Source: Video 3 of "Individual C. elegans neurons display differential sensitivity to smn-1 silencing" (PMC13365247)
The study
Smn-1 is the worm counterpart of human SMN1, the gene mutated in spinal muscular atrophy. The authors silence it by RNAi only in chosen neurons (D-type motor neurons or touch receptor neurons) of otherwise normal worms, and examine those neurons from larva to adult.

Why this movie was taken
It follows touch receptor neurons in one living smn-1-silenced larva. The RNAi is driven by a short mec-3 promoter, active in these neurons; GFP (green) from the mec-4 promoter labels them and their processes. GFP reports both the cell and the activity of its promoter. The six touch neurons are two ALM, two PLM, AVM and PVM; the caption places the PLM neurons at the right end. The worm is kept and fed in a microfluidic device at about 20 °C; the paper says these recordings start at mid-L2. Epifluorescence, 40x oil lens, one frame every 15 min; printed clock 0 to 31 h. Single panel, no scale bar, no control alongside.

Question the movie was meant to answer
What happens to the touch receptor neurons and their processes over larval time when smn-1 is silenced in them?

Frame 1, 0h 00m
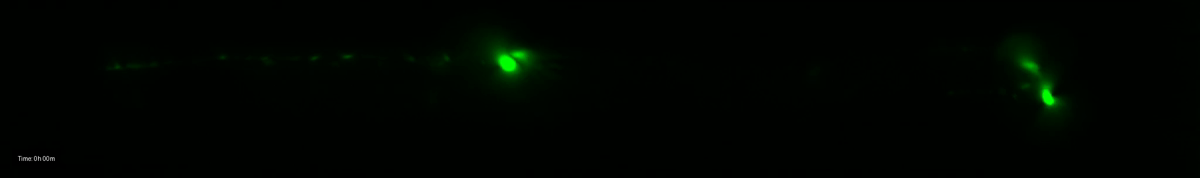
The touch receptor neurons sense gentle touch along the body wall. Each sends a long, microtubule-packed process just under the cuticle, where channels containing MEC-4 convert force into current. ALM and PLM arise in the embryo, AVM and PVM in L1. The transcription factor MEC-3, with UNC-86, keeps mec-4 on, so GFP reports both a living cell and one that maintains its touch-neuron identity. From other work, SMN helps assemble the snRNPs used in splicing and contributes to RNA handling in axons. Neurons with such long processes may therefore be sensitive to its loss. Here smn-1 RNAi is restricted to mec-3-expressing cells, testing whether they fail from their own shortage of SMN.

At the start, neurons at mid-body and in the tail are alive enough to hold abundant GFP. The intense mid-body soma, probably an ALM, is rounded and compact, with a dimmer partner beside it that is probably the other ALM. At least one PLM soma shines in the tail, with a second, weaker signal nearby. Toward the head, the ALM process appears as a faint row of spots, and the PLM processes are barely detectable. This could be early beading or fragmentation, but a thin process weaving out of focus would look similar, so damage is not yet established.

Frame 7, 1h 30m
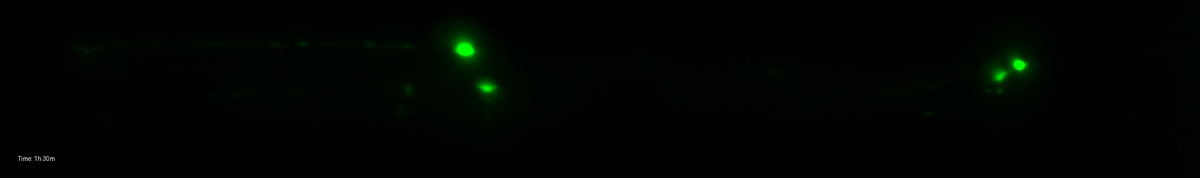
All the touch neurons seen at the start are still alive and still running the mec-4 promoter. The larva rolls about its long axis several times, carrying both mid-body somata from one side to the other. Through each roll the more anterior soma stays the brighter, so the ALM pair differ in GFP content, not just in focus. Rolling also brings out the second ALM's faint process.

The spots on the brighter ALM process stay at nearly constant distances from its soma through the rolls. This weakens my earlier out-of-focus explanation: GFP is probably held in fixed local swellings rather than in moving cargo. Such swellings can mark stalled transport or cytoskeletal disruption, but healthy varicosities are possible, and without a control smn-1 loss cannot be blamed.

Both PLM somata persist with dim, patchy processes. Very faint signals just anterior to the ALMs and between ALM and PLM may be AVM and PVM. No neuron degenerates further here.

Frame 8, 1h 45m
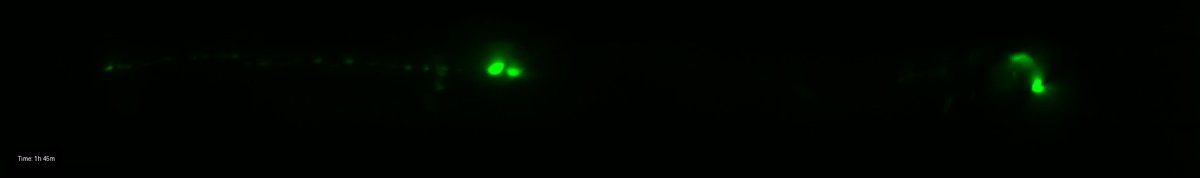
The touch neurons have not changed detectably in 15 minutes; the larva has turned around them. The two ALM somata lie on opposite flanks, and at mid-body they now almost line up, as expected in a side view. In the tail the PLM signals have moved further apart across the body, so the tail has probably bent or twisted relative to mid-body. The arc-shaped PLM signal may be a soma with the start of its process, or movement during exposure, so it is not evidence of a deformed cell.

The more anterior ALM remains the brighter. Its partner's gain in GFP is too quick for new synthesis and probably reflects better focus. The spots toward the head keep nearly the same spacing and order, including one near the far end of the process, which again favours stable local swellings over moving cargo. The candidate AVM signal also stays just anterior to the ALMs. The PLM processes are too faint here to judge.

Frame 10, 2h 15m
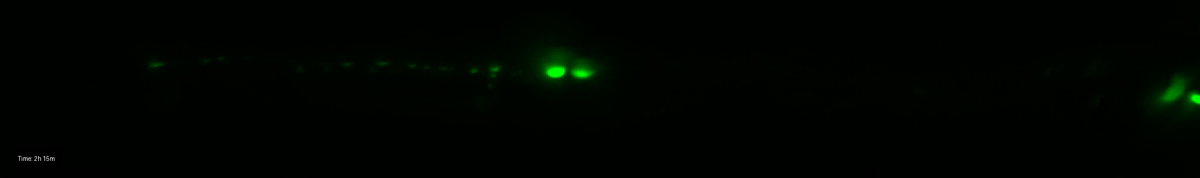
The touch neurons persist without detectable new damage, while the larva probably extends its posterior half. Both ALM and PLM somata remain full of GFP, but the distance between them grows by nearly a fifth in 30 minutes. Growth is too slow for this, and the head-side ALM process lengthens by only a few percent overall, so posterior straightening or relaxation after a bend or contraction is the likely cause. One PLM soma looks rod-like midway, then reaches the edge of the view; its changing outline fits movement or tail bending better than lasting cell deformation, and its clipped signal is not GFP loss.

Along the ALM process, several spots keep their order, and those in the half nearer the soma move outward together by about a sixth, while the far end hardly shifts. Swellings fixed to a process that is stretched with the body would do this; independently moving cargo would not keep such proportions. Focus and overlap of the two ALM processes still blur some of the spots. The PLM processes are too faint to assess.

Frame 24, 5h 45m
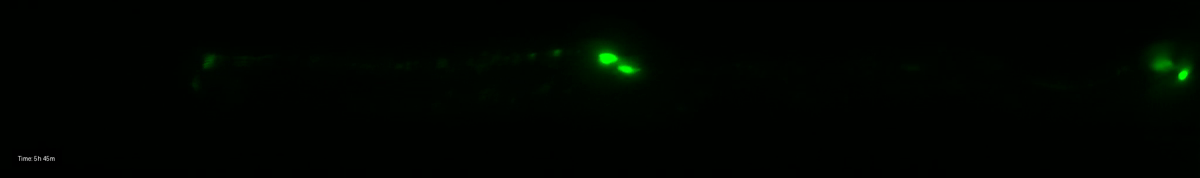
The touch receptor neurons hold their somata and identity for another 3.5 hours: both ALM and PLM pairs stay rich in GFP, so mec-4 transcription has not visibly failed. The longer ALM-PLM distance reverses by 5h 15m, supporting posterior stretching and shortening rather than growth.

From 4h 00m a short crosswise process appears at the head end of the ALM signal and persists through rolls. It is probably the branch that ALM or AVM normally sends into the nerve ring, rotated into focus rather than newly grown. What I called the process's far end may therefore be this branch point.

Two mid-process spots stay within about a tenth of their distance from the soma until 4h 00m, and a pair near the soma does much the same until 5h 30m, favouring anchored swellings. At 5h 45m that pair lies closer to the soma but with the same interval between them, as local bending would give. Several mid-process spots are dim by then, but focus could explain this. The candidate PVM persists, and short arcs of PLM process show faintly. Degeneration remains unproven.

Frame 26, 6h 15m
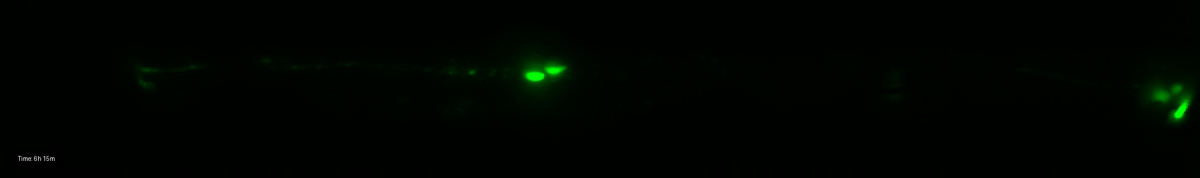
The ALM and PLM neurons still keep their somata and mec-4 expression, and their processes show no new loss. The middle of the ALM process is traceable again at 6h 15m, as a faint, nearly continuous line, so its dimness at 5h 45m was probably focus, not degeneration. The nerve-ring branch also resolves into two arms, still joined to a stretch of process. The head-to-ALM length changes by only a few percent, while ALM to PLM lengthens by about an eighth, mostly between ALM and the candidate PVM; this again suggests reversible posterior stretching.

The larva has rolled, reversing which ALM soma lies higher. The pair of spots near the soma returns to its usual distance with a similar interval between them, so bending or rolling, not slippage, explains its closer position at 5h 45m. The second ALM's posterior taper persists through the roll and may be the short posterior process that normal ALMs can bear. The tail shows an extra signal beside a rod-like PLM, but the candidate PVM appears as a stack of copies in the same view, so the larva moved during exposure and this is probably an echo of a PLM soma rather than a process.

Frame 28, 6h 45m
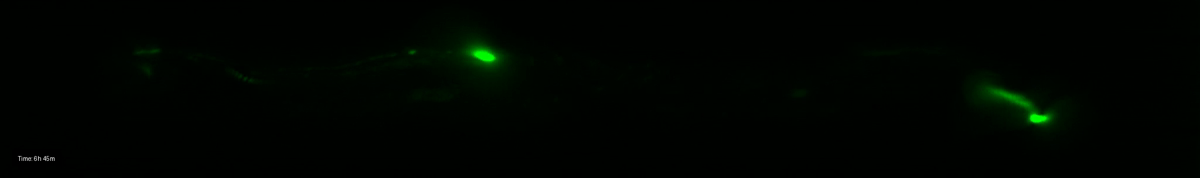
The touch neurons are mechanically carried along as the larva shortens or bends, with no sign of cell death. By 6h 30m the ALM-PLM distance has fallen by about a fifth, and the head-side ALM process also spans less length and turns wavy. A slender process tethered to the skin would be expected to bend with the body. In other work, touch neurons lacking spectrin buckle under compression (AVM does so more readily than ALM; PMC5298879), but bending alone could explain this.

The two ALM somata close up, then show as one by 6h 45m. The second is probably hidden behind its partner, since two faint process strands remain visible. One curved stretch near the head carries a tight, evenly spaced row of spots. A single swelling recorded several times as the head moved would look like this, so it is poor evidence for beading. The prominent spot near the soma shifts nearer, then farther, by more than shortening explains, so fixed swellings remain unproven.

The tail's bright rod leads forward from a compact PLM soma, suggesting a proximal process or the partner soma, blurred.

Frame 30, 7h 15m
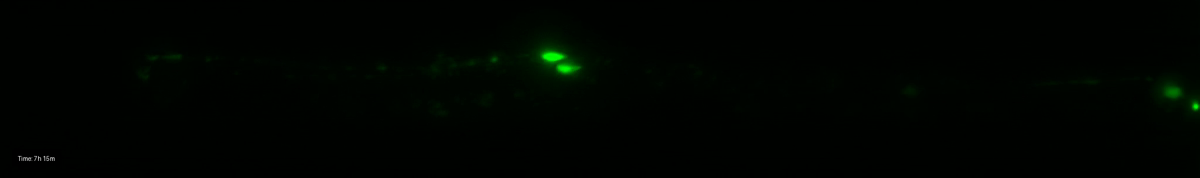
The larva relaxes and straightens, and the touch neurons stretch back out with it, but one PLM neuron begins to lose its GFP. The head-side ALM process and the ALM-PLM interval each lengthen by about 15% over 30 minutes, far too fast for growth, so the earlier waviness was reversible bending. The evenly spotted stretch near the head is gone, as expected if it was a movement effect.

The second ALM soma reappears by 7h 00m, still rich in GFP, confirming that it had been hidden rather than lost. The spot near the brighter soma sits closer to it despite the lengthening, so it has either moved or is a different swelling.

The tail's rod gives way to a rounded, diffuse body, so it was probably the partner PLM soma, blurred. The compact PLM soma, until now the brightest thing in the tail, falls to about three quarters of its peak and its bright core shrinks to about a quarter of its earlier area, while ALM and the partner PLM hold steady. It could be losing protein, shrinking or leaving focus; sustained loss would point to a failing cell. A faint, straighter PLM process leads forward, but its end cannot be seen.

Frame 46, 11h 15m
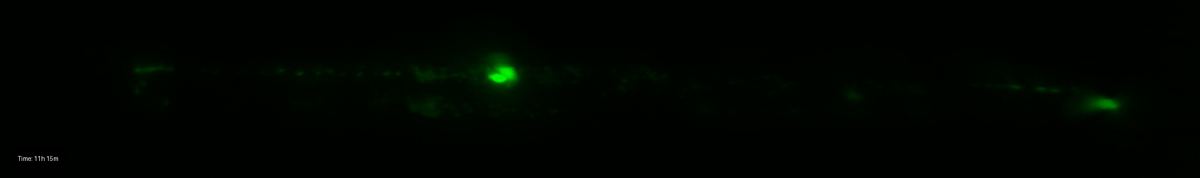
The larva loses one of its two GFP-marked PLM neurons, while both ALMs and the other PLM stay lit. The compact, more posterior PLM soma, already dimming at 7h 15m, is a drawn-out, weaker streak at 7h 45m. By 8h 00m it is gone, and it does not return by 11h 15m through repeated rolls. Light from the tail falls to a third or less, which overlap cannot explain, and the tail lies well inside the view. Defocus should spread light rather than remove it. Because GFP is usually stable, so rapid a loss fits rupture or clearance of a dying cell better than mec-4 switching off, but death itself and its cause are not shown. smn-1 loss, physical injury or imaging stress could each contribute.

The surviving PLM's process looks nearly continuous at 9h 15m. At 10h 00m the body bends and shortens by about a fifth, recovering within 30 minutes, and a row of beads shows along the process. Beads then recur in order from view to view, and by 11h 15m short bright stretches are separated by dim gaps. Impaired transport or cytoskeletal damage could cause such swellings; permanent breaks are not shown.

The ALM somata merge and separate with rolling, so neither is lost. Granular patches on both sides ahead of the ALMs may be gut autofluorescence, weakening my candidate AVM.

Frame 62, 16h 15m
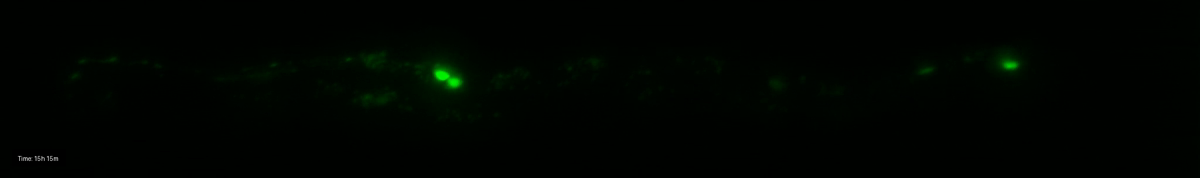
The remaining touch neurons, two ALMs and one PLM, survive four more hours (to 15h 15m on the printed clock), while the PLM process loses detail far from the soma. The second PLM soma does not reappear. Both ALM somata separate clearly and remain rich in GFP as the larva rolls. The posterior ALM again bears a short rear taper, most distinct at 14h 30m; its repeated return supports a normal posterior process rather than a misshapen soma.

The PLM process had a long row of beads at 11h 30m. From 12h 15m the outermost are no longer seen, the intermediate ones dim, and one elongated GFP-rich swelling dominates. It holds its distance from the soma within about a tenth despite bending and rolling, so moving cargo is unlikely. A small bead nearer the soma also recurs. GFP gathering at one site as the rest empties could reflect local microtubule disorder, stalled transport or early dying-back, whereas a thin connecting process could still be present below detection. No break is established.

The granular patches flanking the gut region persist on both sides, further weakening the AVM identification. The candidate PVM and the nerve-ring branch also persist.

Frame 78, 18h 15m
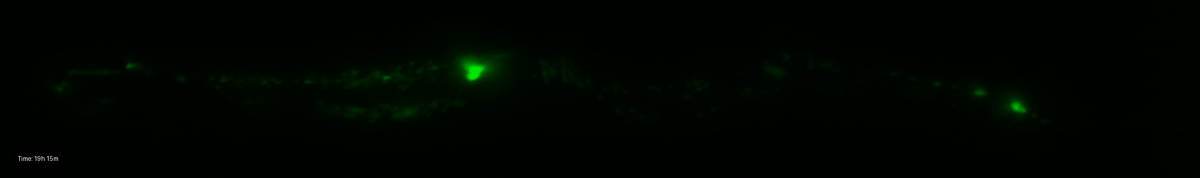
Both ALMs and the surviving PLM remain lit and keep mec-4 on through 19h 15m on the printed clock, while GFP along the PLM process shifts toward the soma. Between 16h 00m and 16h 30m the ALM-PLM distance falls by about a fifth, then recovers and shortens again, so larval contraction still masks any growth. The ALM somata overlap and separate with rolling, and their merged, lobed outline at 19h 15m is not cell deformation.

The formerly dominant PLM swelling keeps its distance but fades to about half its brightness, and at times cannot be found. The bead nearest the soma recurs at a similar distance and becomes over three times brighter. At 19h 15m three beads stand at nearly equal intervals, dim away from the soma. The sites look anchored whereas their GFP content varies, as expected if transport stalls near the cell while the outer process empties; tension, focus or normal varicosities remain alternatives.

The ALM process shows a long row of spots, yet its stretch near the nerve ring is often smooth and GFP-filled. That argues against widespread fragmentation but does not prove continuity, since in other work severed worm axons still persist a day later (PMC10675840).

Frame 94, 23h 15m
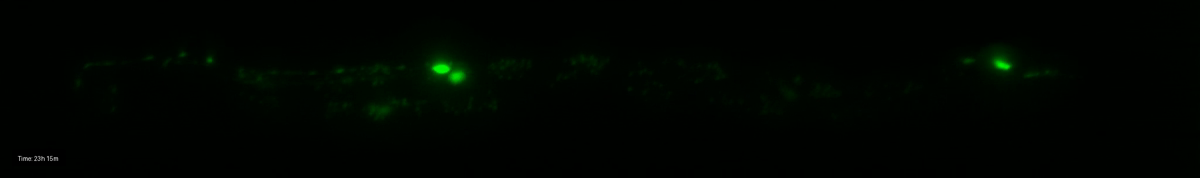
Between 19h 15m and 23h 15m on the printed clock, both ALMs and the remaining PLM survive with mec-4 on, but the PLM process fades from view beyond its first bead. Beads farther out still show up to 20h 15m. From 20h 30m the stretch ahead of the first bead is nearly as dark as background in every view, through rolls and bends. That bead, meanwhile, keeps its distance from the soma and stays bright, and the soma itself grows brighter, so general dimming or bleaching is not the reason. Retraction or dying-back, with GFP held in a short stump, is the likely reading; a process too thin or empty to detect is possible.

Behind the PLM soma a slender stretch becomes traceable from about 19h 45m and persists. PLM normally bears a short posterior neurite (PMC10470942), so this may be filling or focus rather than new growth; the dim gap next to the soma is not an established break.

Both ALM somata separate from 21h 15m and stay smooth; the posterior one looks softer later, probably from focus. A fifth-sized drop in ALM-PLM distance at 20h 00m reverses within 30 minutes and fits contraction. Faint ring-outlined granules resemble gut granules, so my candidate PVM may also be gut autofluorescence.

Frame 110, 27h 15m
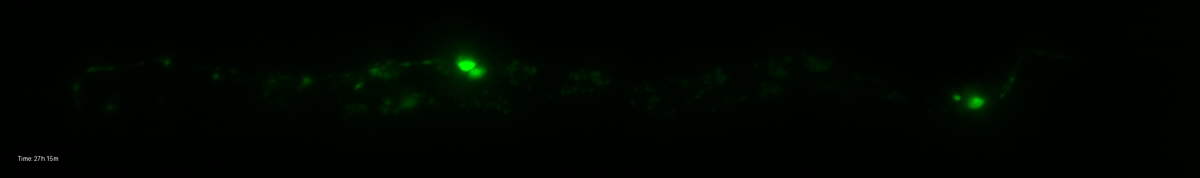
Both ALMs and the remaining PLM survive another four hours with mec-4 still on, and the PLM's forward process stays missing from view beyond its first bead. The ALM somata overlap at 24h 00m and 24h 30m, then separate again as the larva turns, still smooth and rich in GFP. The ALM-PLM distance falls by about an eighth by 24h 30m and mostly recovers by 26h 00m, while the head-side ALM process barely shortens, so posterior bending or contraction is the likely cause.

The PLM bead nearest the soma keeps its spacing until 26h 45m, then sits about a third closer at 27h 00m and 27h 15m. The tail is sharply bent then, so foreshortening is likely, although slippage of the swelling is possible. A much longer, slender process behind the PLM soma is revealed at 26h 45m, just before that bend, and stays visible. It probably came into focus rather than growing in 15 minutes. It looks nearly continuous at 27h 15m, so its earlier patchiness was probably partly focus. A dim gap next to the soma remains, leaving the connection unproven.

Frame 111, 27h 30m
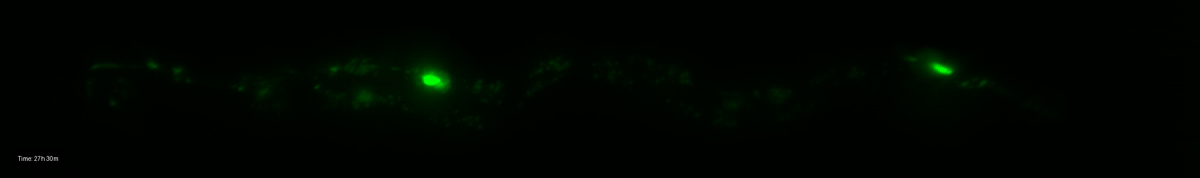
The touch neurons are carried along by a new body wave, with no sign of cell loss. ALM-PLM distance stays the same while the head-to-ALM stretch shortens by about a tenth within 15 minutes, so the front of the larva has probably bent or contracted. The brighter ALM soma now mostly overlaps its partner, which remains as a dim lobe behind it, so that partner's dimming is not loss of mec-4 expression. The GFP-rich PLM soma lies stretched along the body axis, consistent with rotation or movement.

The sharp tail bend has relaxed. A faint PLM bead ahead of the soma sits back near its pre-bend distance, which favours foreshortening at 27h 15m over slippage and again suggests an anchored swelling. Behind the soma, the slender process gives way to short patches and a faint trail. Such a quick switch more likely reflects changing focus than fragmentation, and gut granules may contribute to the patches.

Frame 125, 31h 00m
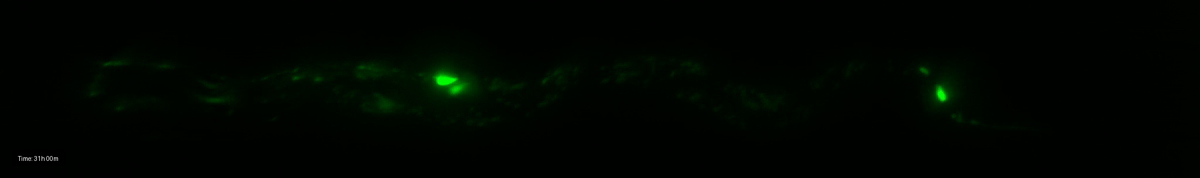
Both ALMs and one PLM end the recording lit, with mec-4 on; the other PLM soma is still missing. The partner ALM separates again at 28h 45m and 31h 00m. When separate it now peaks below the brighter ALM by a quarter or so, a larger gap than in the first hours, which could mean declining GFP or a deeper position. Between 28h 00m and 29h 15m the head-to-ALM stretch shortens by nearly a quarter while ALM-PLM barely changes, then mostly recovers, as expected of local bending or contraction.

The PLM bead nearest the soma stays close to its usual distance and swings around with the soma as the tail bends at 31h 00m. It is an anchored swelling on the stump of the process rather than the lost PLM soma, because it brightened gradually from a bead in a row. No forward process is detectable just beyond it, although the PLM soma is now brighter than before. Behind the soma, the slender process returns by 27h 45m and follows each bend, supporting movement or focus rather than fragmentation at 27h 30m. Its near part still looks beaded.

The ALM process near its soma looks almost smooth at 28h 45m, so many nearby "spots" were probably gut granules or focus. The PLM loss and stump are the clearest damage, but without a control neither can be assigned to smn-1 loss.

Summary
Touch receptor neurons convert body-wall force into current along slender, microtubule-supported processes. MEC-3 and UNC-86 keep mec-4 on, so GFP marks neurons that are alive and retain their identity. Both ALM somata stay compact and lit from 0h 00m to 31h 00m; their apparent mergers reverse as the larva rolls. The PLM pair does not. The compact, more posterior PLM soma dims from 7h 00m, is a weak streak at 7h 45m and is absent from 8h 00m to the end, while light from the tail falls to a third or less.

The surviving PLM's forward process changes stepwise: nearly continuous at 9h 15m, a row of beads from 10h 00m, mainly one distant swelling from 12h 15m, then a brightening bead near the soma. From 20h 30m the stretch just beyond that bead is no longer detectable. Meanwhile its soma about doubles in peak GFP, and a process behind it becomes visible from about 19h 45m. Body movement bends and shortens the processes by up to a fifth, recovering within about 30 minutes (6h 30m to 7h 15m, 10h 00m, 20h 00m). AVM and PVM were never securely identified.

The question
In this larva the touch neurons fare unequally. The ALM pair survives with mec-4 active for 31 hours. One PLM probably dies between 7h 00m and 8h 00m, and the other keeps its soma but loses its visible forward process from the far end toward the cell between about 12h and 20h 30m. Overlap and clipping do not explain the PLM loss, and defocus is unlikely. Beading followed by loss is the order expected of a dying-back process; tubulin mutants also pass from small beads to swellings and degeneration in touch neurons (PMC4230729). Without a control or a measure of SMN-1, the movie does not show that smn-1 loss is the cause; injury, device stress or light could contribute. Touch sensitivity was not tested.

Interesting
1. The larva shows no net elongation: ALM-PLM distance ends slightly below its start. In normal larvae in a growth device the PLM process lengthens by about 10 micrometres per hour (PMC8260276), and in a companion smn-1-silenced larva the spacing of two motor neurons grows by about 40% in 21 hours. Slow growth or arrest, perhaps from poor feeding or stress, could itself affect the neurons. I am fairly sure of the lack of growth, provided magnification is constant. Test with midline length, moult timing and unsilenced animals in the same device.

2. One PLM vanishes within an hour while both ALMs persist. PLMs may be more vulnerable, or tail bending may have injured one. Confidence in the loss of GFP is high, in cell death moderate. Test with a second, mec-4-independent marker, a corpse or engulfment reporter, and more animals.

3. The surviving PLM soma brightens as its forward process empties. GFP may be trapped in the soma when transport or the process fails, or mec-4 output may rise. Confidence is low. Test with photoconvertible GFP and a microtubule marker.

4. Granular signal along the gut rises about fourfold. Probably autofluorescence accumulates with age or stress, though display scaling could contribute. Test with spectral imaging and GFP-negative siblings.

